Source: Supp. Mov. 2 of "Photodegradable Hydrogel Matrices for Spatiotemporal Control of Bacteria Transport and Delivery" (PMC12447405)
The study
The authors form light-degradable PEG hydrogels in a microfluidic channel (250 µm wide, 8.3 µm high), partly degrade chosen areas with patterned 365 nm light, and film how Bacillus subtilis behaves in them.

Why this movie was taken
It shows the "degradation ladder", adjoining zones of one hydrogel given different light doses. Labels give the dose in mJ/mm2, from 168 at right (fully degraded, liquid, next to the sink well where cells were added) through 42, 12.6 and 4.2 to 2.1 at far left; short white ticks mark zone borders. Higher dose means more degradation. Nutrient broth was placed in the source well, beyond the left edge. Undegraded gel was left between the pattern and the channel's side walls. The channel contains 10 µm support pillars. Bacteria express GFP (green); 20× fluorescence microscopy. The authors drew the dashed white line to mark a place of interest. Single panel; printed clock 0.0 to 20.1 s, about 0.1 s per frame; scale bar 100 µm.

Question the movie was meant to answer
Where are the bacteria, and how do they move, if at all, in zones degraded to different levels?

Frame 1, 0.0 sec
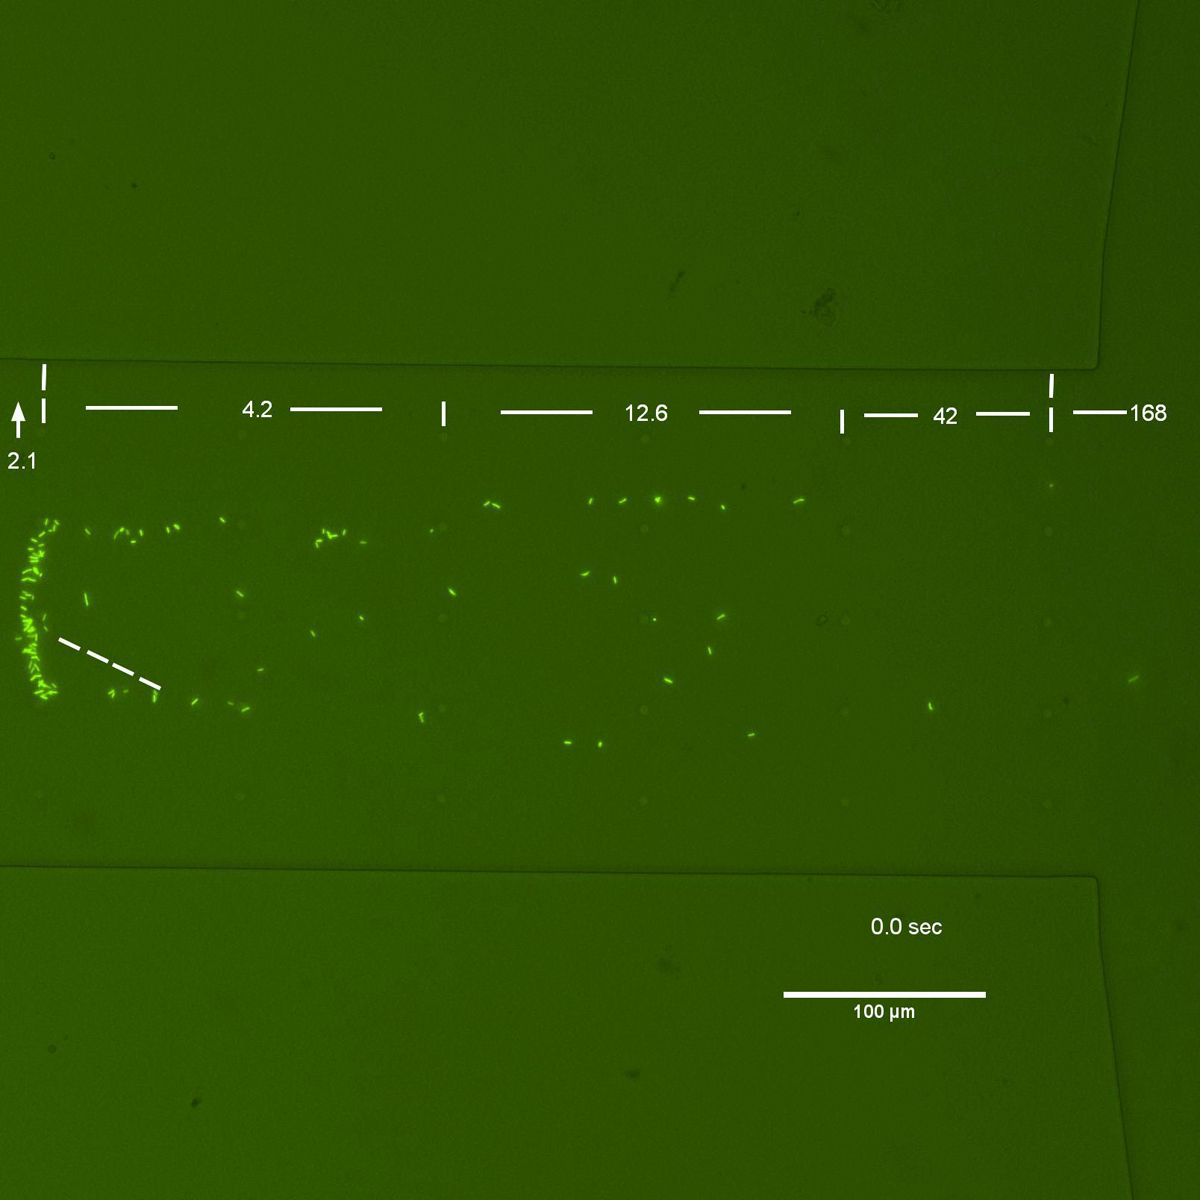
Bacillus subtilis, a rod-shaped bacterium, swims by rotating bundles of flagella, alternating runs with reorienting tumbles; its chemoreceptors bias this walk toward nutrients. Here cells entered from the sink, and broth in the source well should draw them through ever less degraded gel. In an intact PEG network the mesh is typically nanometres wide, so nutrients diffuse through but a cell body nearly 1 µm thick cannot. Light cuts crosslinks, and the experiment asks how much cutting lets a cell pass, and whether it then swims, squeezes or sticks.

The population has already travelled the ladder. Dozens of GFP-expressing cells are packed into a band at the 4.2/2.1 border, with almost none visible beyond it, while only scattered cells occupy the 12.6 and 42 zones. The 4.2 gel has therefore admitted cells, and the 2.1 gel probably stops them; attraction to broth would explain the build-up, though persistent swimming into a barrier could contribute. Cells also line the sides of the 12.6 and 4.2 zones, and the lane they outline narrows toward the source, perhaps because weaker light at the pattern margins leaves firmer gel there. One frame cannot tell swimming cells from trapped ones.

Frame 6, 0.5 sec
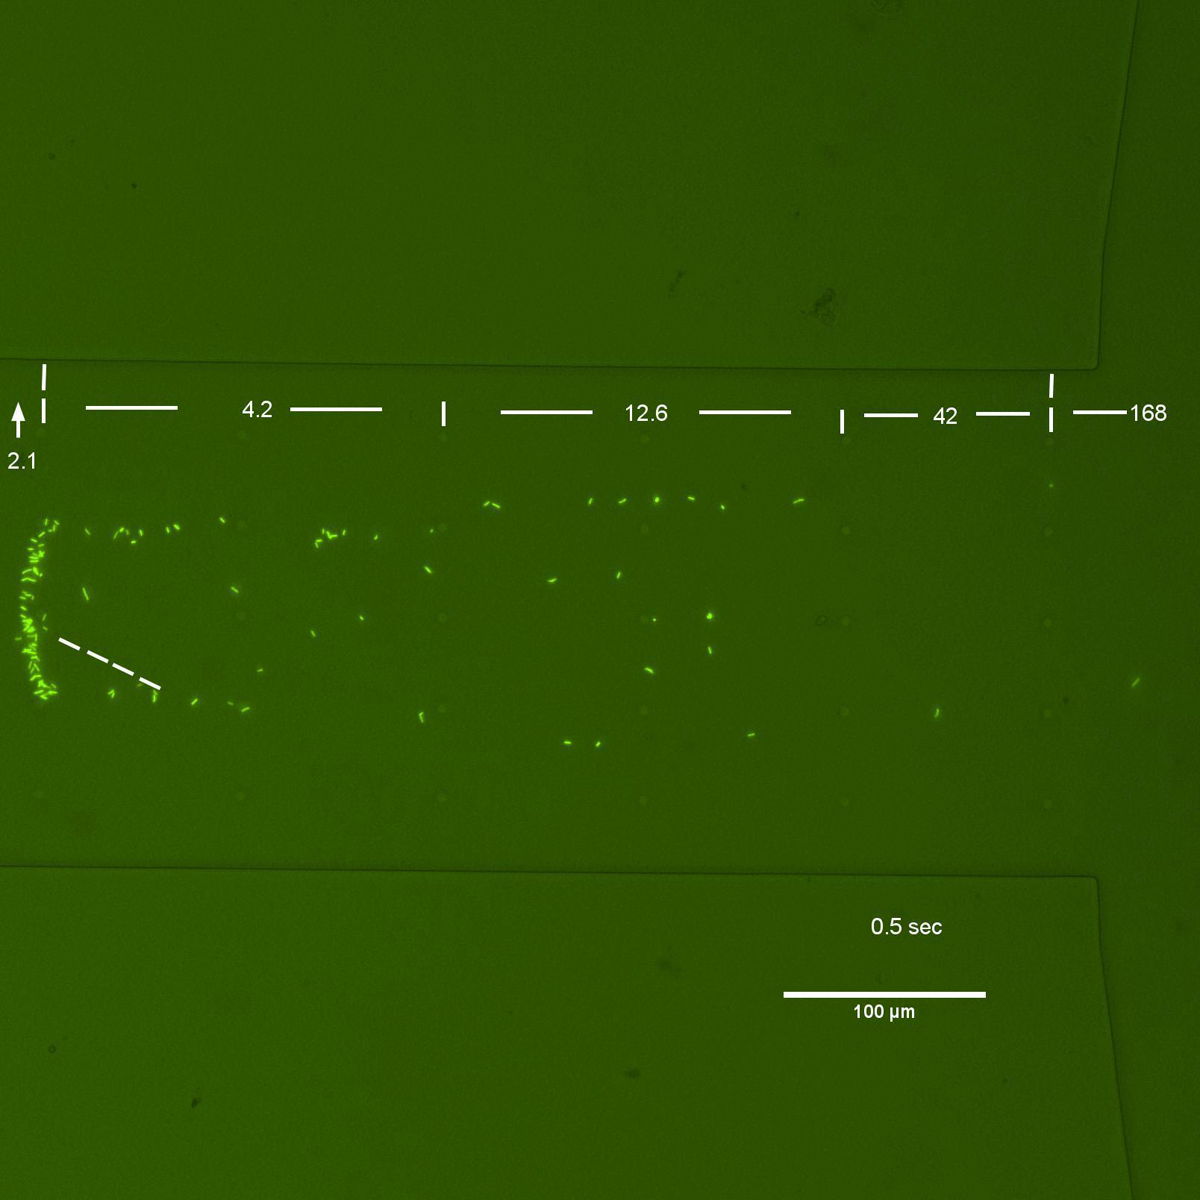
The 12.6 gel lets some cells swim freely. Away from its sides, two cells run about 11 and 17 µm toward the source in half a second, roughly 20-35 µm/s, comparable to B. subtilis tracked elsewhere (about 19 µm/s in liquid, 31 as swarmers; PMC7298715). The network there has probably lost enough crosslinks to offer flagellar propulsion little resistance. Another cell nearby advances about 6 µm while its rod foreshortens to a compact spot, as if turning end-on, perhaps reorienting.

One swimmer crosses from 12.6 into 4.2 at about 30 µm/s without evident slowing, so the 4.2 gel is passable at least near this border. Deeper in 4.2, two mid-lane cells shift only 2-3 µm, which could reflect resistance or a pause, while two smaller cells leave opposite sides and swim 7-8 µm sinkward at about 15 µm/s.

Most cells lining the sides stay put, as does the band at 2.1, consistent with trapping in firmer gel. A few mid-lane cells in 12.6 are also still, so dose alone does not decide who swims; they may be stuck to a surface or non-motile. With some cells heading away from the broth, so few runs cannot demonstrate chemotaxis.

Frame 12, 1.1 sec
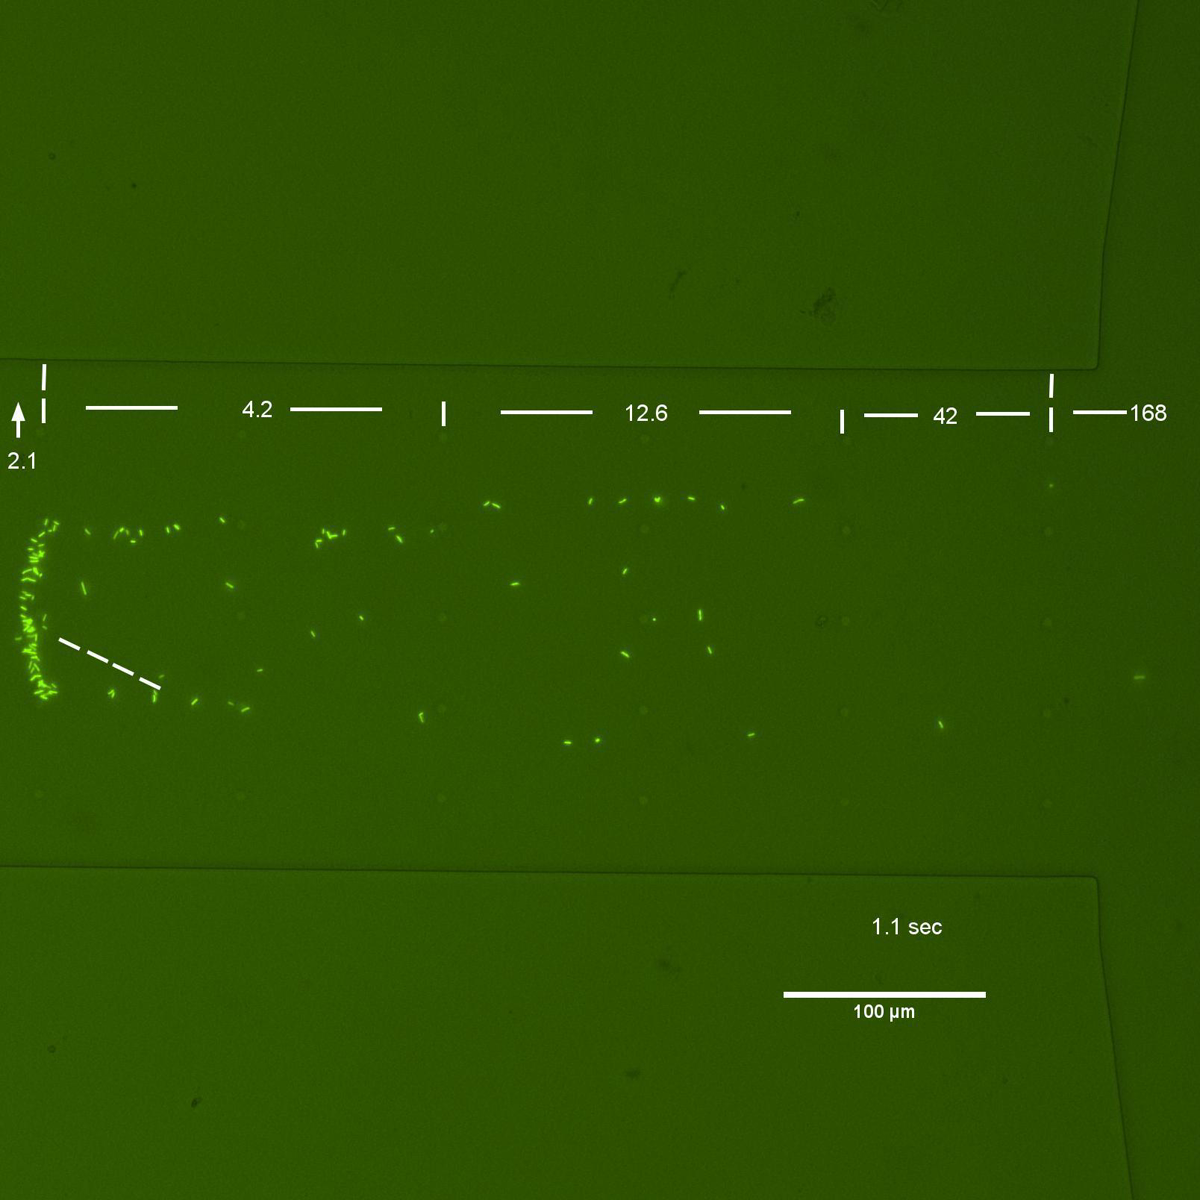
Paces in the 4.2 gel are graded rather than uniform. The swimmer that entered from 12.6 runs another 21 µm at a steady 35 µm/s, almost to the side of the lane, so it still meets little resistance there. Two smaller cells keep swimming sinkward, one along that same side for about 9 µm at 15 µm/s, the other off the opposite side, near the foot of the marked path, for about 12 µm at 20 µm/s. So not every side-lining cell is trapped.

The two slow mid-lane cells closer to the source gain only about 3 µm again, each along its own long axis. Creep sustained over two intervals favours flagella pushing against resistance over a pause, perhaps in denser patches of an unevenly degraded network, though weaker motors would look similar.

In 12.6, two cells keep running toward the source at roughly 25-30 µm/s. The end-on cell lies flat again as a rod pointing across the channel, having barely advanced; this supports a reorientation. The cell in 42 drifts 6 µm, mostly sideways. The band at 2.1 holds its place.

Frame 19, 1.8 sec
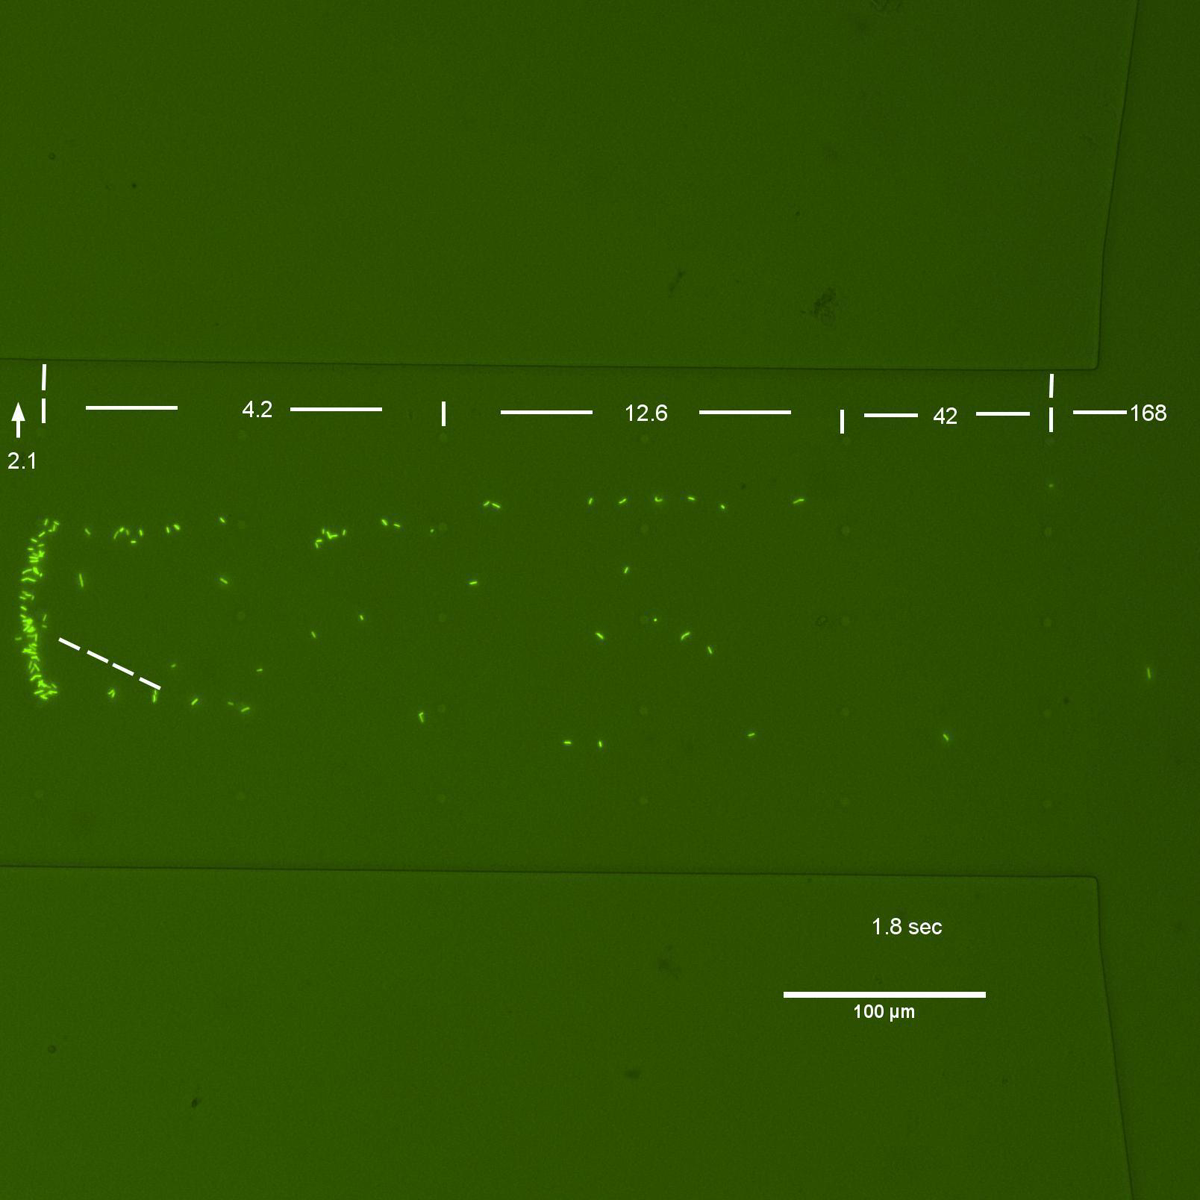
The sides of the lane seem to catch swimmers. The cell that crossed 4.2 at 35 µm/s meets the smaller, dimmer sinkward cell at the side within about 0.1 s. The two cross and stay distinguishable: the large swimmer slides a few micrometres farther and stops by about 1.7 s, while the small one ends about 6 µm sinkward of it and turns on the spot. Both had been swimming, so the side, perhaps helped by the encounter, has arrested them. Repeated arrests like this could build up the lined sides, with cells lodging in firmer gel or merely pausing against it.

Mid-lane in 4.2, the two creeping cells advance nearly 4 µm each, about 5 µm/s, again along their long axes; a third creeping interval strengthens the case for propulsion against resistance. The cell heading sinkward from the opposite side makes 8 µm at 11 µm/s.

In 12.6, one cell runs 21 µm toward the source at 30 µm/s, nearing the 4.2 border, and another does about 22 µm/s. The cell that lay across the channel swings diagonally between 1.4 and 1.6 s, then moves along its new axis, a reorientation followed by a run. In the liquid 168 zone a cell rotates roughly a quarter turn with little net travel. The band at 2.1 does not advance.

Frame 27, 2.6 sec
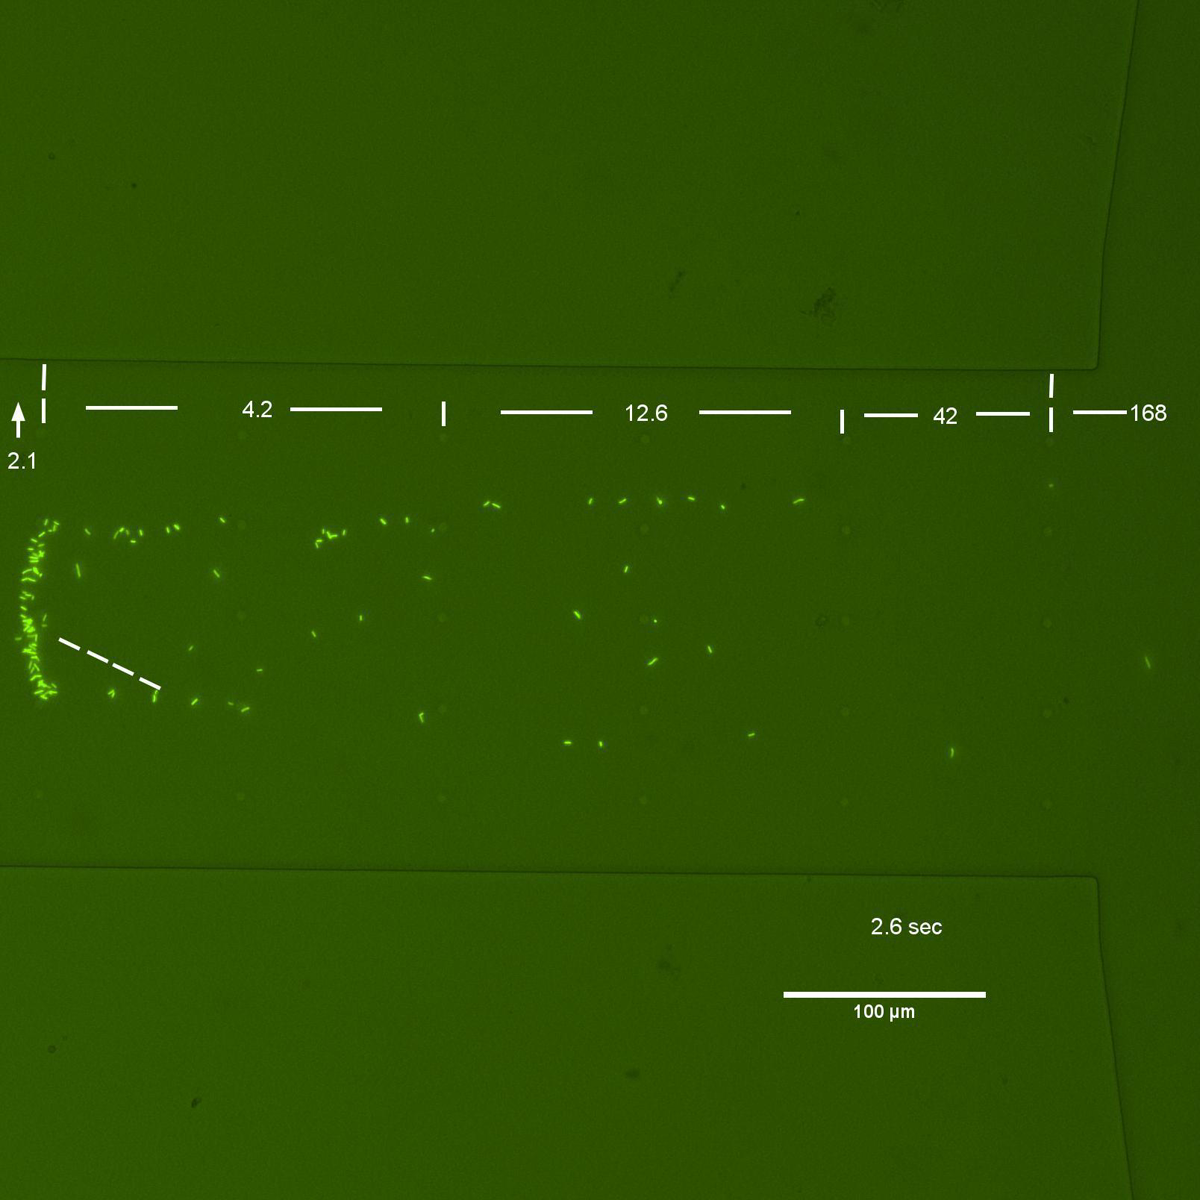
The border between 12.6 and 4.2 does not slow a fast swimmer. A second cell crosses it at about 2.3-2.4 s, covering 23 µm toward the source at a steady 29 µm/s, so the network's resistance probably does not jump there. In 12.6, two more cells run at about 20 and 25 µm/s on diverging diagonals, one toward each side of the lane.

Deeper in 4.2, the two creeping cells gain another 5 µm each, about 6 µm/s, while the cell that left the side keeps heading sinkward into the lane at roughly 15 µm/s.

At the sides, the smaller of the two cells that collided moves 5 µm sinkward, so contact can be a pause rather than capture; the larger swimmer stays where it stopped. A side-lining cell in 12.6 turns briefly end-on and flattens again without travelling, suggesting it is held in place but still motile.

The cell in 42 swings its axis back and forth about every 0.7 s while drifting 8 µm. So regular a swing looks more like a body wobbling around its swimming direction than a series of random tumbles. The band at 2.1 still does not advance.

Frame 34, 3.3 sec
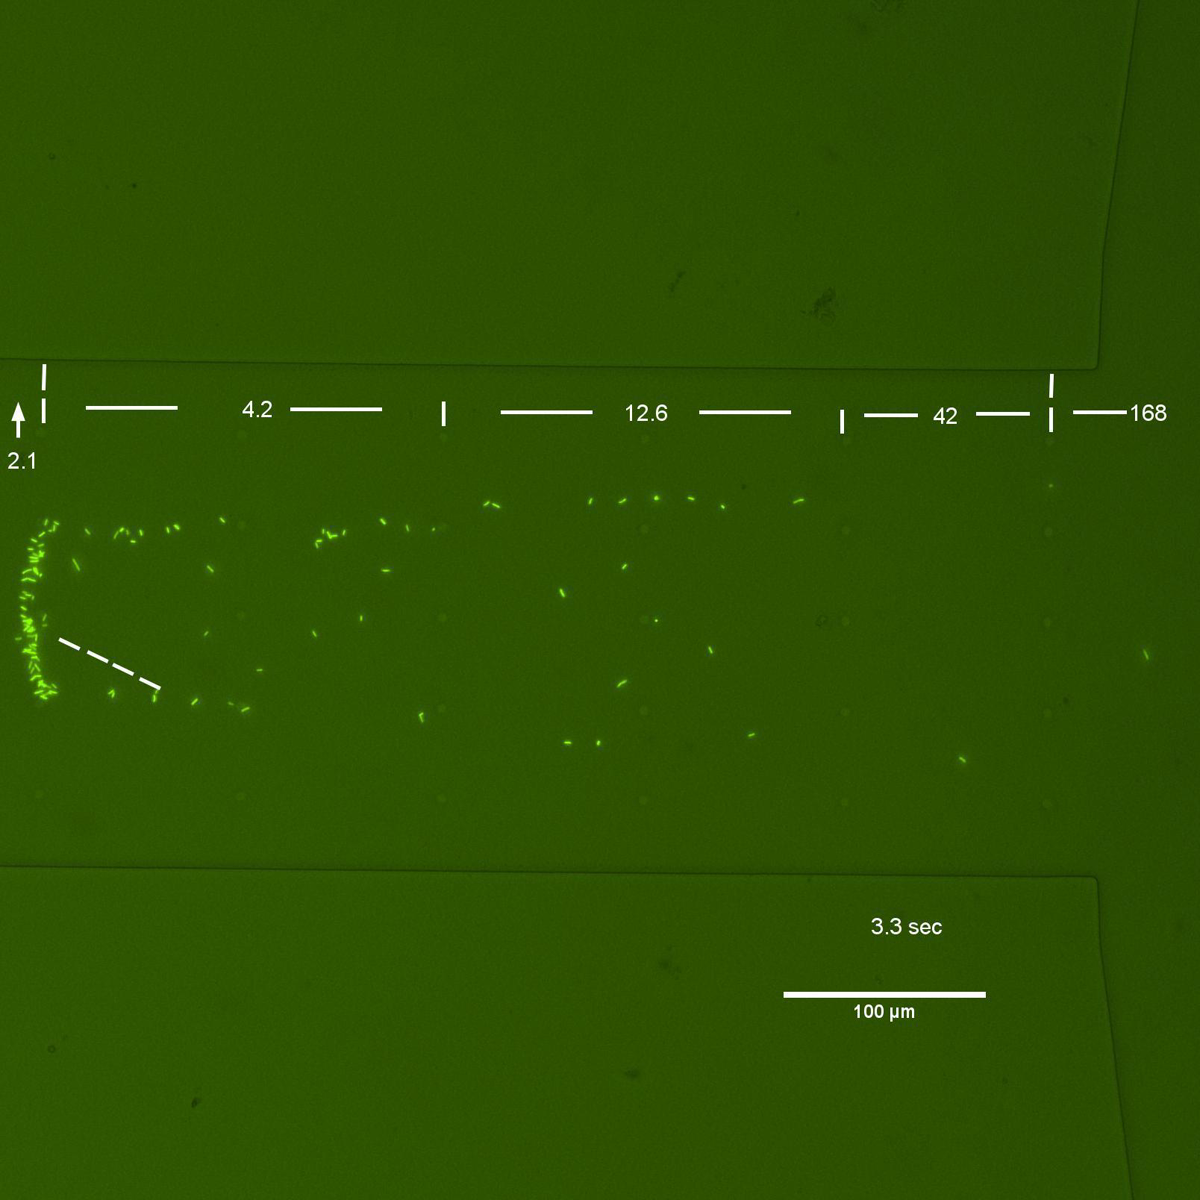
Depth in the 4.2 gel alone does not set a cell's pace. Two mid-lane cells about 30 µm apart, at nearly the same distance from the source, differ nearly threefold: one of the creepers gains 4 µm toward the source (6 µm/s), while the cell that left the side keeps heading sinkward, 11 µm at 16 µm/s. Either the network is patchy, perhaps including tracks opened by earlier cells, or the cells differ in motor output. The faster cell's heading also shows that individuals can swim away from the broth, as expected if chemotaxis only biases a random walk.

The latest crosser sustains 29 µm/s to about 29 µm inside 4.2, again showing no gradual slowing. In 12.6, the two diverging runners continue at about 20 and 27 µm/s.

The pivoting cell at the side of 12.6 turns end-on again, supporting attachment with active rotation. The cell in 42 swings its axis and moves 6 µm sinkward. The band at 2.1 remains stalled.

